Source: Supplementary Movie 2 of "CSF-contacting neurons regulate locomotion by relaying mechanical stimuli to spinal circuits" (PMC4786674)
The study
The authors examine cerebrospinal fluid-contacting neurons (CSF-cNs), cells around the central canal of the spinal cord with an apical extension reaching the fluid. They use calcium imaging, a pkd2l1 channel mutant and behaviour tests in zebrafish larvae to ask what these cells sense and whether they affect locomotion.

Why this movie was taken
It is part of the basic description of CSF-cN structure. Earlier work suggested the cells carry cilia. Here a single CSF-cN is filmed outside the animal, on a cover slip, three hours after plating. Cells were dissociated from 4-day-old larvae carrying pkd2l1:GCaMP5G (calcium sensor) or pkd2l1:tagRFP (red fluorescent protein) and recognised by that fluorescence. The frames are greyscale, in one panel; which reporter is shown is not stated, so brightness should not be read as calcium. Genotype at pkd2l1 is not stated for this movie. No frame interval, clock or scale bar is given (100 frames).

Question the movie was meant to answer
In an isolated CSF-cN, is the cilium still or motile?

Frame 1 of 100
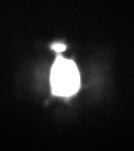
This neuron has kept its polarity after being taken out of the spinal cord: a rounded cell body narrows to a short neck that carries a distinct bulb, most likely the apical extension that met the cerebrospinal fluid in the larva. In other work, zebrafish CSF-cNs are GABAergic cells lining the central canal that express the channel Pkd2l1 (PMC4018565), with an apical process bearing microvilli and a cilium. That apparatus is well placed to sense the fluid's flow, chemistry or deformation as the body bends, and the axon passes the signal to spinal circuits.

A still cilium would act as a passive antenna, whereas a motile one, driven by axonemal dynein, would beat by itself. Isolating the cell removes canal flow and the canal's beating cilia, so sustained rhythmic bending here would most likely come from the cell itself. Only labelled cells show, though, so an unlabelled cell settled nearby could go unseen, and the glow flanking the soma is unexplained out-of-focus light.

The reporter fills the soma and bulb to saturation, hiding any finer structure there. A faint wisp at the tip of the bulb could be the cilium, which holds little cytoplasm, but the bulb's sideways spread could also be a cilium blurred by motion. The faint stubs at the base are probably neurite remnants or adhesions. One frame cannot show whether anything beats.

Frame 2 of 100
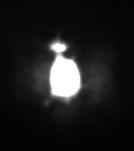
The neuron's apical process appears to be swinging while the cell that carries it stays put. The faint wisp I tentatively called the cilium leaned off one shoulder of the bulb a frame ago. It now rises nearly upright from the middle of the bulb as a longer, thin filament, while the soma, neck and bulb keep their outlines. Drift of the whole cell therefore cannot explain the shift, and the filament's slender shape makes a cilium more likely than a fleck of cytoplasm.

If the cilium is motile, dynein arms would be sliding its microtubule doublets against each other to bend it, with no neighbouring cilia needed. One change of position is not a beat, though. Thermal bending or a stir in the medium could also tip a flexible filament, and part of its apparent lengthening may be the tip coming into focus. Repeated, regular returns to the same positions would favour active beating.

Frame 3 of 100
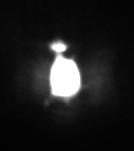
The presumed cilium has moved again: the thin filament that stood upright from the bulb is no longer distinct, and a soft, broad haze caps the bulb instead. The soma, neck and stump beside the neck stay in place and equally sharp, so a shift of the whole cell or of focus is unlikely. The change is confined to the apical tip, where the bulb's upper margin has also become more evenly domed, perhaps because the base of the filament now projects differently over it.

A cilium bending out of the focal plane, or sweeping fast enough to smear within one exposure, would both look like this. Disassembly is a poor explanation, since the filament's visibility changes from one frame to the next, though the frame interval is unknown. Three different appearances in three frames weaken the case for a rigid, still cilium, but no position has yet recurred, so passive wobble remains possible and no rhythm can be claimed.

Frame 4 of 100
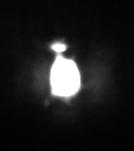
The presumed cilium has changed posture again: the haze that capped the bulb in the last frame is now lopsided, with a faint wisp tilting off the shoulder on the side of the neighbouring stump. The bulb's upper margin has lost its even dome and dips slightly beneath that wisp, while its underside, the neck and the soma hold their outlines. The motion therefore stays at the apical surface, which suits a filament pivoting or bending from a base anchored in the bulb. The reappearance of a wisp also argues against the cilium having been lost or resorbed in frame 3; it was probably out of focus or blurred.

The filament has revisited its first posture: this lean matches the one in frame 1 closely in tilt and is only slightly fainter. A dynein-driven beat would bring the cilium back to the same place in this way. One good return does not establish a rhythm, though, and passive wobble is still possible.

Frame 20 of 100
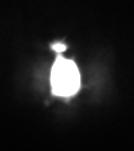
The cilium is most likely beating under its own power, because its return to the stump-side lean has become regular. Since frame 4 the filament has come back to that lean at frames 7, 12, 17 and 20, with shorter leans between, and its postures repeat best after eight frames, about three apparent cycles. In the last few frames it leaned, rose nearly upright, shrank to a haze over a domed bulb and leaned again as a thin, distinct thread. Thermal bending should not keep such time, so passive wobble is now unlikely.

The cilium also swings past the bulb's midline: at frames 8 and 16 it tilts away from the stump, though less far than it leans toward it. The stroke is therefore two-sided in this view and probably lopsided, unless the bulb hides part of it. The order of postures is not the same in every cycle, as expected if the beat does not fit a whole number of frames.

The soma, neck and basal stubs hold their shape, which argues against vibration of the whole cell and suggests that three hours after plating the neuron still supplies its axoneme with ATP. Dynein-driven bending is the probable mechanism, though the movie does not show it directly. With no frame interval, the true beat frequency cannot be read.

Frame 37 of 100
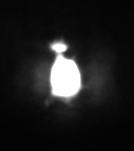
The neuron is still driving its cilium, with no visible slowing, stalling or loss of reach. The filament has kept returning to the stump side, for example at frames 22, 27, 32 and 35, and postures five frames apart now match well, which fits two apparent cycles of roughly two and a half frames each. This return over many cycles strengthens the case for active beating over passive wobble. Dynein and its ATP supply, if they are the motor as I suspect, are evidently holding up under illumination.

The successive postures differ from cycle to cycle. From frame 20 to 23 the filament alternated sides every frame, leaning toward the stump and then tilting away; just before this frame it leaned, stood up slightly past the midline, and then shortened into the soft haze seen now. That haze spreads toward the stump over a flattened bulb, whereas three frames ago it lay on the far side of the midline. The beat is therefore being caught at shifting phases, and the order seen from frame to frame is not the true stroke path. Tilts away from the stump at frames 21, 23, 26 and 31 confirm that the swing crosses the midline. Soma, neck and basal stubs keep their shape, so the bending remains confined to the apical tip.

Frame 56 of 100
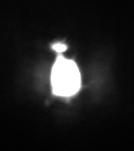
The neuron is still driving its cilium past the midpoint of the movie, with no obvious loss of reach: the filament stood nearly upright just before this frame, slightly past the midline, and now leans toward the stump as a distinct thread. Soma, neck and basal stubs hold their shape, so the cell remains intact and the movement stays apical.

The cilium's leans in this stretch, clearest at frames 43, 46, 48, 51 and 56, are two, three or five frames apart, a five-frame gap spanning two cycles. An apparent cycle of about two and a half frames, rather than three, would produce these gaps and explains why the posture following the upright one keeps changing. Natural variation between strokes may add to it. Continued return to the same few postures favours a self-sustained oscillation, probably dynein-driven, over random wobble. In the canal, such a cilium could stir fluid as well as sense it, but this movie tests neither.

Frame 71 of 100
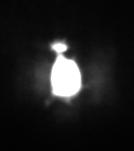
The cilium is still oscillating well past the movie's midpoint, with no lasting loss of reach, so the neuron is probably still fuelling its dynein. In the latest apparent cycle the filament leans toward the stump, stands nearly upright, shortens to a tuft just past the bulb's midline on the far side, and then leans toward the stump again. This return closely matches the posture three frames earlier, and leans since frame 56 have recurred every two or three frames, supporting a regular rhythm over random wobble. The softer, shorter lean now than at frame 56 is better read as a different phase than as weakening.

The tuft beyond the midline, seen also at frames 60 and 67, shows that the swing is still two-sided, with a smaller excursion away from the stump than toward it. Part of the stroke may be foreshortened or out of focus. Whether the stroke is planar or rotary remains unclear, and several real beats could fit within one apparent cycle. The soma, neck and bulb hold their shape, so the cell itself is not being visibly rocked.

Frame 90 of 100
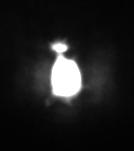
The neuron is still driving its cilium near the end of the movie, with no sign of fatigue. In the latest cycle the filament leans toward the stump, stands almost upright as a thin thread, shortens to a tuft near the bulb's midline, then leans again. Its reach is about what it was around frame 71, while the soma, neck and bulb hold their shape.

The cilium has made seven apparent cycles since frame 71, with leans two or three frames apart and averaging about 2.7. The present lean therefore belongs to a rhythm slightly quicker than one cycle per three frames, and the mix of twos and threes is what such a rhythm gives when sampled once per frame, although small changes in beat rate could add to it. The swing still crosses the midline: the filament tilted clearly away from the stump at frame 86, although the tuft in the latest cycle stays near the middle.

For this isolated cell, the evidence favours a motile cilium beating without canal flow. Dynein remains the probable motor, but the movie cannot show whether all CSF-cNs behave this way or what the beat does in the larva.

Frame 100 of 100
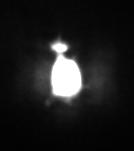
The cilium is still beating as the movie ends, so this neuron has sustained the motion throughout. In the last cycle the filament stands upright as a thin thread, collapses into a broad haze over the bulb, leans toward the stump and stands upright again, closely matching its posture three frames earlier.

The apparent rhythm has shifted slightly. Leans since frame 87 have come three frames apart, at 90, 93, 96 (weaker) and 99, instead of the earlier mix of twos and threes, so the cilium's apparent cycle has lengthened from about 2.7 to nearly three frames. The cell may have changed its beat rate a little, as living cilia do, or the frames may not be evenly timed. If several beats pass between frames, the longer apparent cycle does not even say whether the beat slowed or sped up.

In this stretch the filament barely passes the midline, so the far-side swing seen at frame 86 is less evident. Soma, neck and bulb do not move with the tip, placing the bending in the cilium itself, probably through ATP-fuelled dynein. For this cell the answer is a motile cilium, though its true frequency, its stroke shape and any role in stirring or sensing fluid remain open.

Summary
This CSF-contacting neuron keeps its apical pole, a neck ending in a bulb, and drives a thin filament there that is most likely its cilium. From frame 1 to frame 100 the filament leans toward the neighbouring stump, stands upright, tilts a shorter way past the bulb's midline or dissolves into haze, and keeps returning to these postures. The probable engine is axonemal dynein sliding microtubule doublets with ATP from the cell, which the movie does not show directly.

The leans recur about every 2.6 to 2.7 frames, seen as gaps of two and three frames, and lengthen to nearly three frames after frame 87. These are sampled cycles, not the true beat rate. The filament's contrast and reach do not decline, so the beat shows no fatigue. The whole neuron creeps steadily toward the stump side, by about 3% of its soma width over the movie. That slow drift cannot produce a rapid rhythm confined to the apical tip, and it accounts for most of the kymograph's gradual brightening, which is therefore not a calcium signal.

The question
The cilium is motile in this cell, provided the filament is the cilium, which no ciliary marker confirms. It leans at frames 1, 4 and 71, stands upright at frames 2 and 100 and tilts to the far side at frames 8 and 86. Its rhythm is stronger than in any of 1,000 shufflings of the same frames, and the soma, neck and bulb underside show no such rhythm. This favours active beating over thermal wobble, although no fixed-cell or ATP-depleted control is available. Other studies also describe one motile cilium on each CSF-cN (PMC6493769, PMC10617989).

That the beat needs no canal flow or neighbouring cilia rests on the stated preparation, because unlabelled cells would be invisible here. I have some doubt about the labelling: out-of-focus light flanks this soma, whereas the companion movie described as in vivo shows a round, apparently free cell with its own moving filament. If the two files were exchanged, motility would stand but independence from the canal would not. Beat frequency, stroke shape and generality to other CSF-cNs remain unanswered.

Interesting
The rhythm loses its timing. Postures match well three, five and eight frames apart but hardly beyond about sixteen, whereas a perfectly steady beat, even one sampled too slowly, would go on matching. Sampling therefore explains the twos and threes, but I am fairly sure that either the beat rate wanders or the frame timing does. Motile cilia in the zebrafish canal average about 12 beats per second (PMC10617989). Imaging at several hundred frames per second with time stamps would give the true rate and its variation.

The swing is lopsided, reaching roughly twice as far toward the stump as away from it. The stroke may be asymmetric, rotary with part out of focus, or viewed obliquely; I am unsure. Fast imaging at several depths would show its path, and electron microscopy could reveal whether dynein arms and a central pair are present.

The neck and bulb persist throughout. If the cell is isolated as stated, the apical cytoskeleton may hold this polarity without junctions, at least for hours; I am fairly sure of the persistence, not of the mechanism. Labelling actin, microtubules and basal bodies, then depolymerising each filament system, would test what maintains it and whether beating depends on it.

